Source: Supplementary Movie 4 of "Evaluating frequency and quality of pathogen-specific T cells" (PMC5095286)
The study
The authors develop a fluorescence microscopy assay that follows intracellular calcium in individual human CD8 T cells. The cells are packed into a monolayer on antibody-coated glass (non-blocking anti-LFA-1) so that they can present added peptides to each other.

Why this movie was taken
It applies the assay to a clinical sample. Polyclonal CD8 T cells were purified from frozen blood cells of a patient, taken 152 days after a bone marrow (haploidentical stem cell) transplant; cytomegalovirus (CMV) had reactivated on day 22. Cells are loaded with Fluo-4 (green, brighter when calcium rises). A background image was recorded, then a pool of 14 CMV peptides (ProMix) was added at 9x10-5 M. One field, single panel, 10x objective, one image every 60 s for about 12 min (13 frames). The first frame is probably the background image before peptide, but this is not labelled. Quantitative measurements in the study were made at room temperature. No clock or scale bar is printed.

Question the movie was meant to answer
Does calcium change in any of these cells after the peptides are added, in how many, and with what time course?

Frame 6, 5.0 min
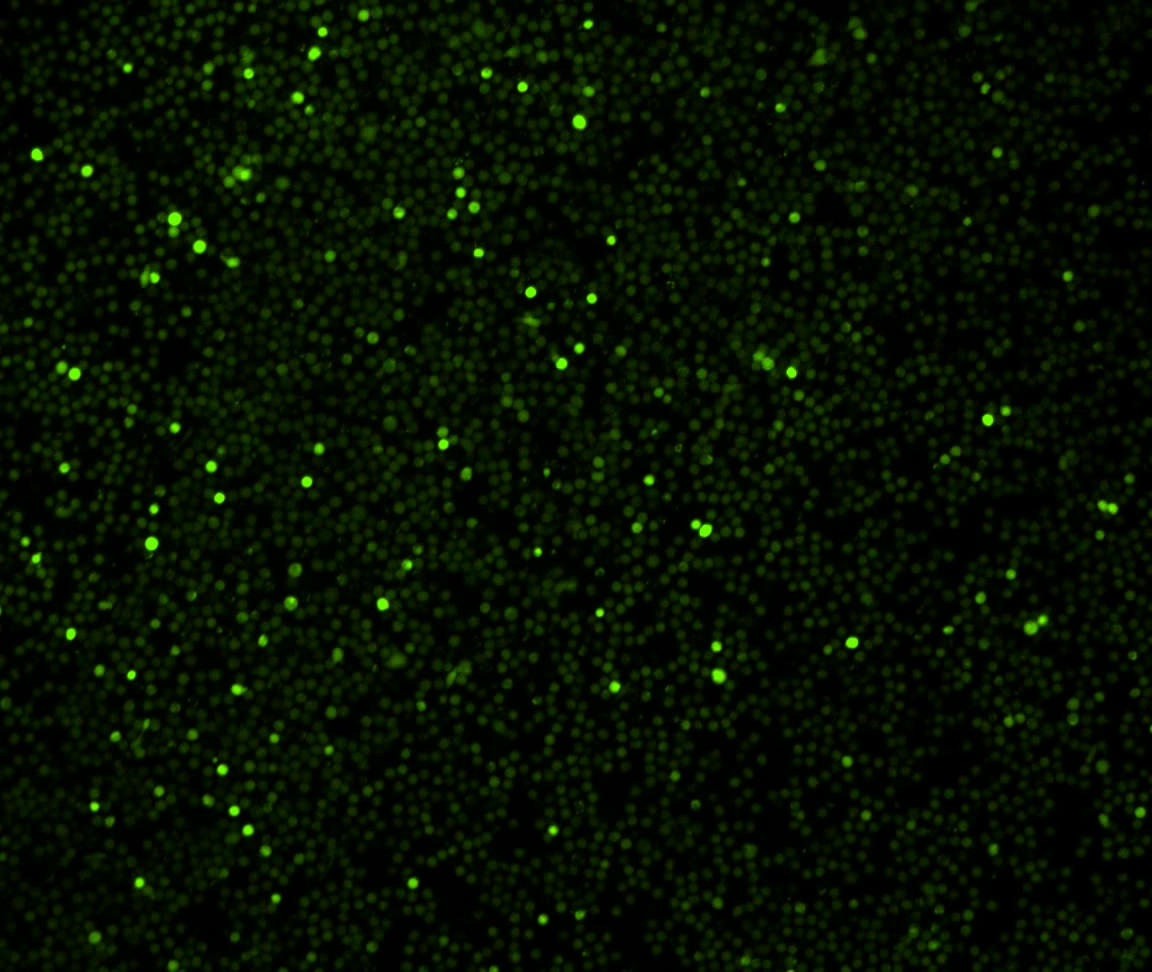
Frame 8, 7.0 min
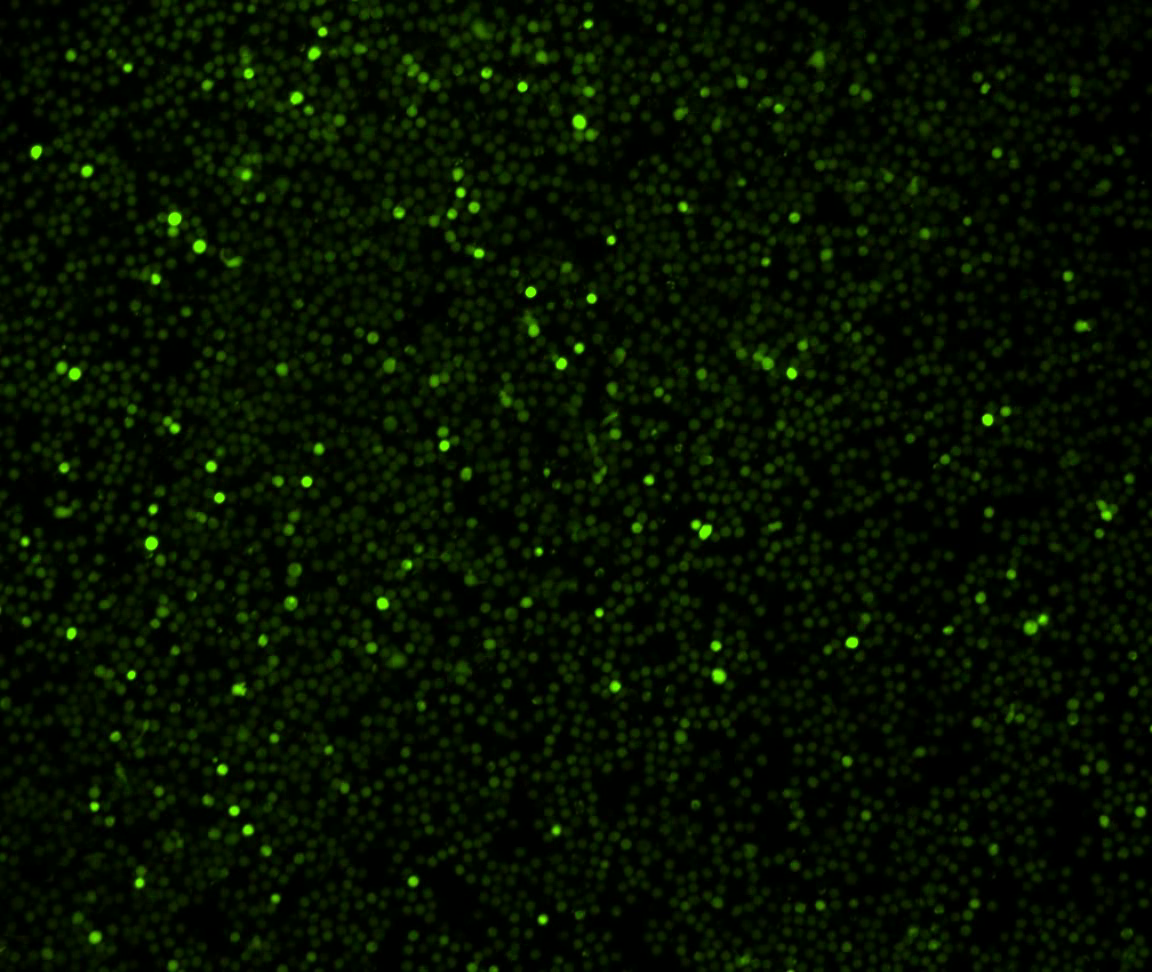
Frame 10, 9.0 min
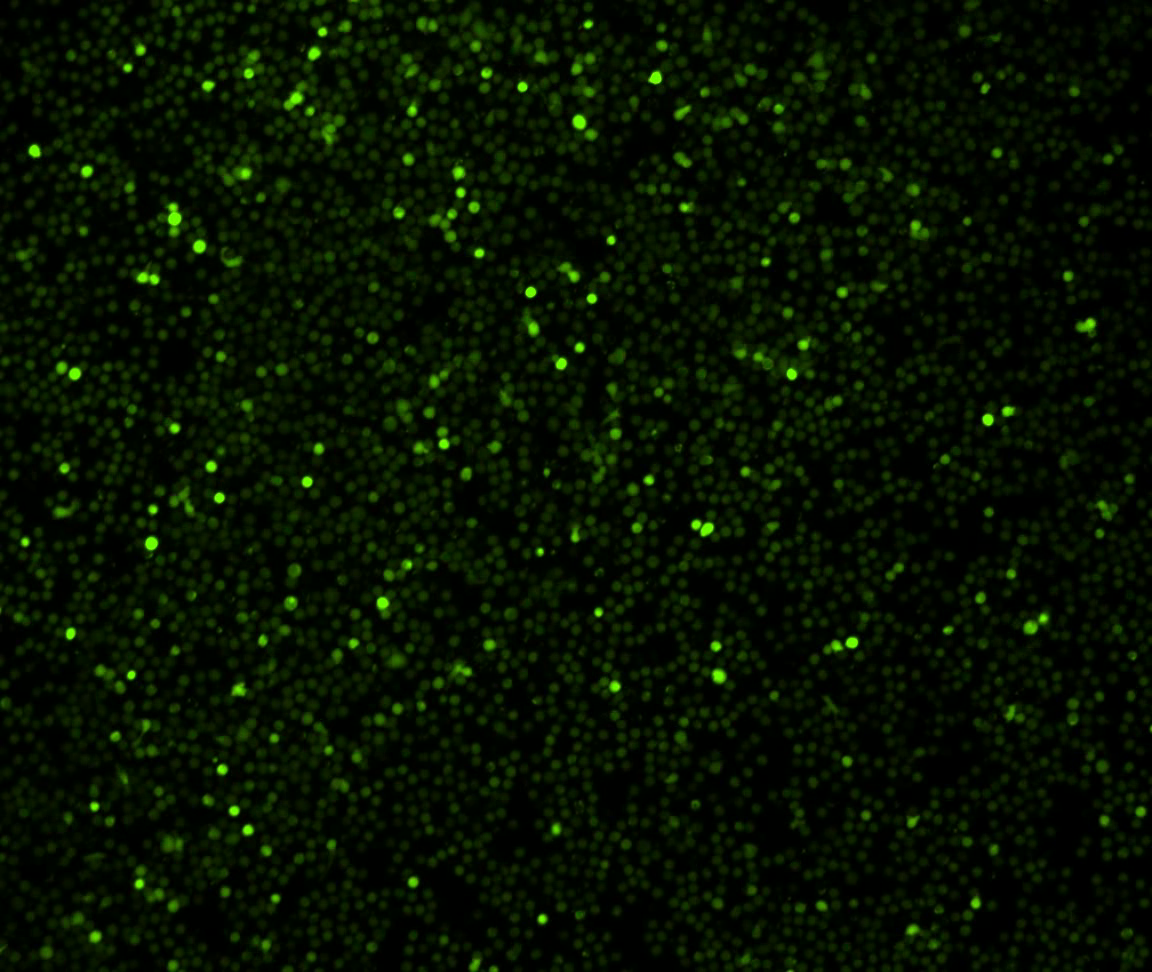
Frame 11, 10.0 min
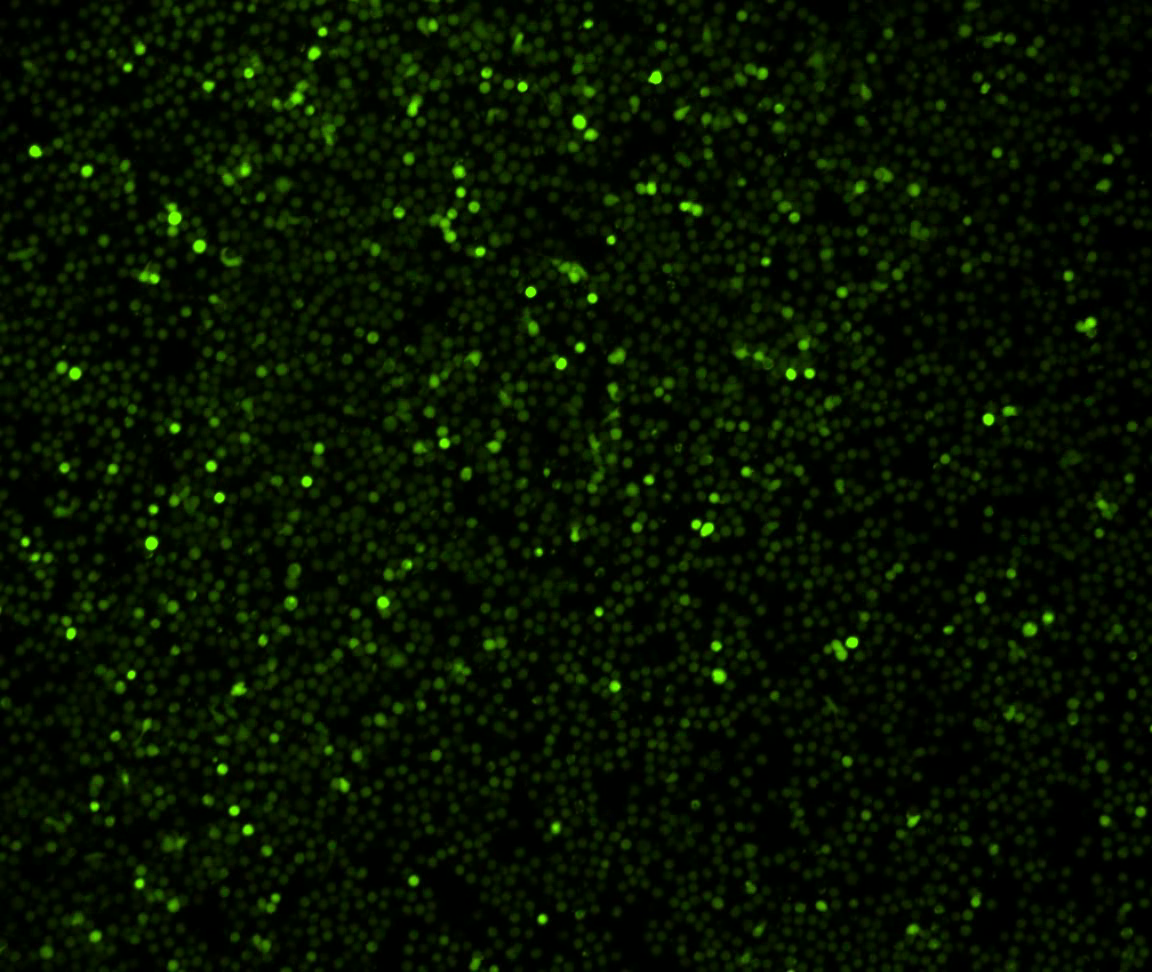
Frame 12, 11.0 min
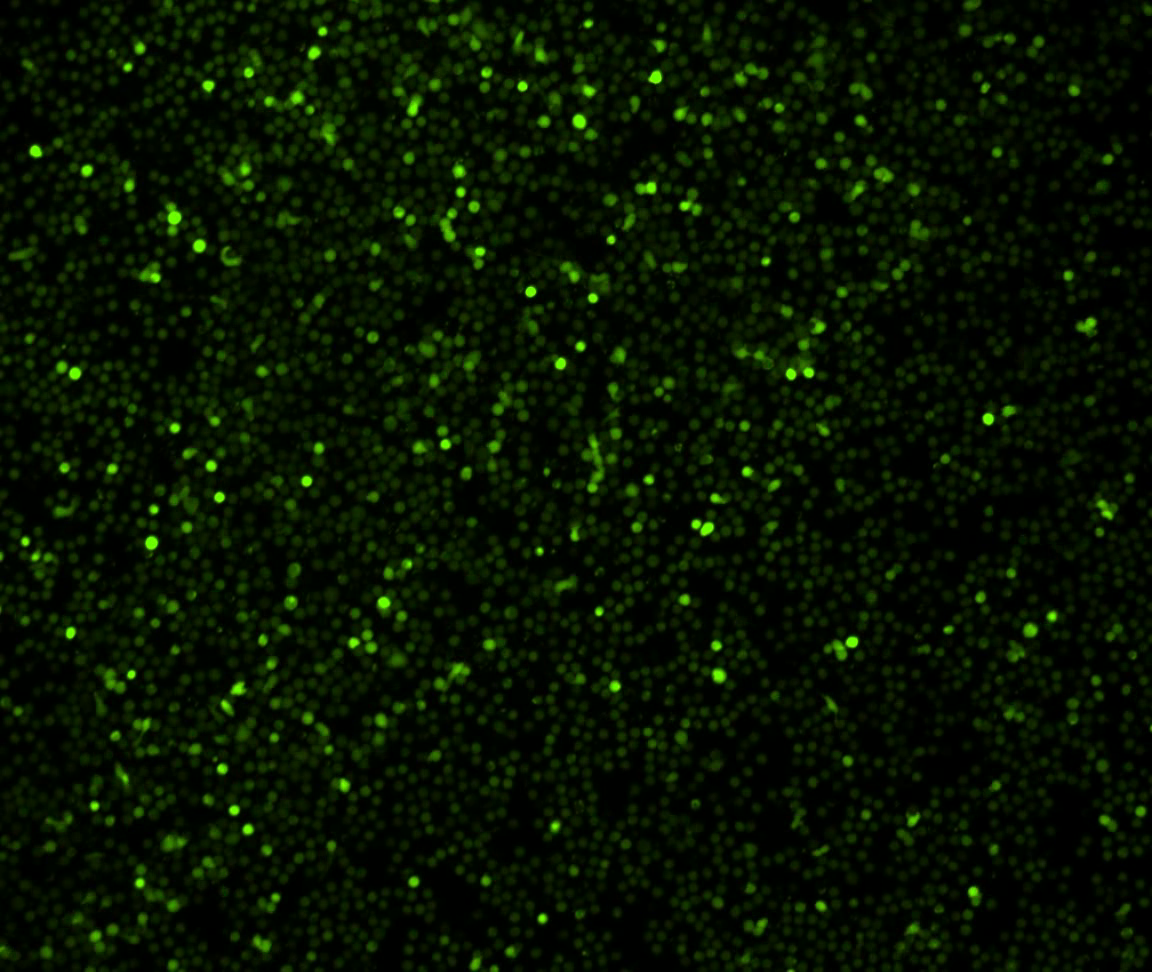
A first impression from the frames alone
Calcium recruitment starts late and accelerates to the end instead of plateauing. Seen: almost no cells rise in the first 3 minutes. By the measured counts in the notes, about 15 cells are raised at 4 min, 50 at 5, 110 at 7, 225 at 10 and 320 at 12, and starts per minute climb from about 40 to 115. Resting cells between them do not brighten. Established knowledge: a receptor that binds its peptide-HLA can raise calcium within seconds to a minute, so a single synchronous exposure should give an early burst that then tails off, as the notes report for the two healthy-donor movies. Inference: the chance of firing per cell is itself growing. Slow delivery or HLA loading of the mixed peptides, a range of receptor sensitivities, a contact or soluble signal from active cells, allorecognition in a transplant sample, or slow stress in thawed cells that hits a sensitive subset could each produce this.

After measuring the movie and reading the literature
Patient T cells light up late, still accelerating
In one film of a transplant patient's T cells, calcium began rising only about three to four minutes into the recording and more cells joined each minute until near its end, whereas healthy-donor cells mostly joined within the first two to three minutes; the paper already plots this difference.

The cause is untested: no solvent, irrelevant-peptide or HLA-block film of this patient's cells exists in the material, and there is only one patient film.

The observation itself is real. In that field, 464 of 3,867 initially resting positions crossed threshold at some time (creeping cells inflate this), and 233-274 more cells were bright in the last frame than in frame 2. Almost none rose for three minutes. Then single cells switched on among quiet neighbours: net 6 at frame 5, 57 at frame 7, 144 at frame 10, 274 at frame 13. Motion-linked starts rose from 162 in frames 6-9 to 263 in frames 10-13. The first reader's slope is too steep: rates run from about 34 to 69-78 per minute, the final two values are level, and tracks seen at least twice accelerate less. Non-responding cells were flat and drift was under a pixel.

Both healthy-donor films do the opposite: 160 of 356 starts in the first interval with NV9, and a peak within about 1.5 minutes with the same peptide pool, even sampled once a minute. Patient cells also rise less and flicker more.

'The chance of firing per cell is itself growing' holds for the population only. Independent delays, cut off while still rising, give the same curve. Slow mixing is unlikely, given the donor's fast response to the pool and no spatial onset gradient, although one quadrant gained fewer cells. Recruitment is the harder rival. Cells beside lit ones fire 1.9 times as often and there are more adjacent pairs than an uncoupled simulation gives. But adjacent responders are not closer in time than shuffled ones, which rules out strong short-lived recruitment, and the fast donor films cluster too. A lasting, weak neighbour effect cannot be told from static clustering.

The best account, about 60%, is a slow, weak-agonist-like response, resembling the paper's own weak peptides. Slow loading of HLA-A*01:01, which presents two of the 14 peptides, is not separated from poor T-cell quality; a reviewer raised this.

The finding is already in print. Figure 5b plots this curve with nearly my stricter counts, Supplementary Figure 7B plots accelerating mean intensity, and the text and reviewer reply describe a delayed, oscillating, weak-agonist-like response, citing this movie. Only the single-cell rates and spatial tests are added. Interest is low.

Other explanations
(1) Slow HLA-A*01:01 loading or low effective dose, about 15%. For: only 2 of 14 peptides fit A*01:01; raised by a reviewer. Against: authors cite similar A1/A2 binding. Untested here.
(2) Slow mixing, about 4%. Against: the same pool in the donor acts within about 1-1.5 min; all quadrants start at about frames 5-7 and onset is uncorrelated with position (r=0.06, -0.05). For: the lower-right quadrant gains only 37 cells v 70-94 elsewhere.
(3) Recruitment by active neighbours as main cause, about 8%. For: a resting cell beside a lit one fires 1.91x as often; 127 adjacent responder pairs v about 61-65 in the uncoupled simulation; a sustained coupling of about 2x simulates similar hazard ratios (1.6-1.9). Against: adjacent responders are no closer in time than shuffled ones (|dt| 2.83 v 2.77+-0.19), which excludes a short-lived (2 min) effect of 4x or more (simulated z -3.2 to -4.2 range about -4; observed about +0.3) and makes 2x unlikely; excess clustering over tile-shuffle is also present in both fast donor movies (0.135 v 0.055; 0.188 v 0.103; patient 0.216 v 0.124), so it does not explain the patient's slowness. Sustained coupling cannot be separated from static clustering: the timing test had no power for it, and my earlier future-neighbour and prior-neighbour time-shuffle tests are also weak.
(4) Non-peptide cause (thaw stress, alloreactivity, handling), about 12%. No vehicle control.
(5) Imaging artefact, about 1%: resting cells flat, no drift.

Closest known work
Nearest: PMC5095286 (source; opened): same data, same curve, same weak-agonist reading. Left as new: only per-cell onset rates after motion linking, the absence of an onset gradient, and the neighbour-timing test; all modest.
PMC5903031 (passages opened): CMV-specific CD8 cells after stem-cell transplant include low-, medium- and high-affinity classes; fits mixed sensitivities, but A*02:01 and no calcium kinetics; it found high-affinity cells well represented, which does not favour a uniformly weak pool.
PMC6336795 (passages opened): steps of tens of seconds in receptor signalling at 21 C; same idea of stepwise delay, far shorter, antibody stimulus.
PMC9536835, PMC9477740, PMC4657482 (search listing only): kinetic proofreading and ligand-dependent timing. Weak ligands delaying calcium onset is credited by the paper to J Exp Med 1997 and J Immunol 2010; not read.

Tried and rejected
Focus, drift, exposure, saturation: rejected. Moving cells counted as new starts: inflate rates, but concurrent and linked counts still rise. Frame-rate effect: donor pool at 60 s still peaks early. Delivery gradient: uneven number of responders, no onset gradient. Strong short-lived neighbour recruitment: rejected. Sustained weak coupling: not rejected. Withdrawn as uninformative: prior-neighbour time shuffle, and the future-neighbour ratio, which rises under simulated coupling too.

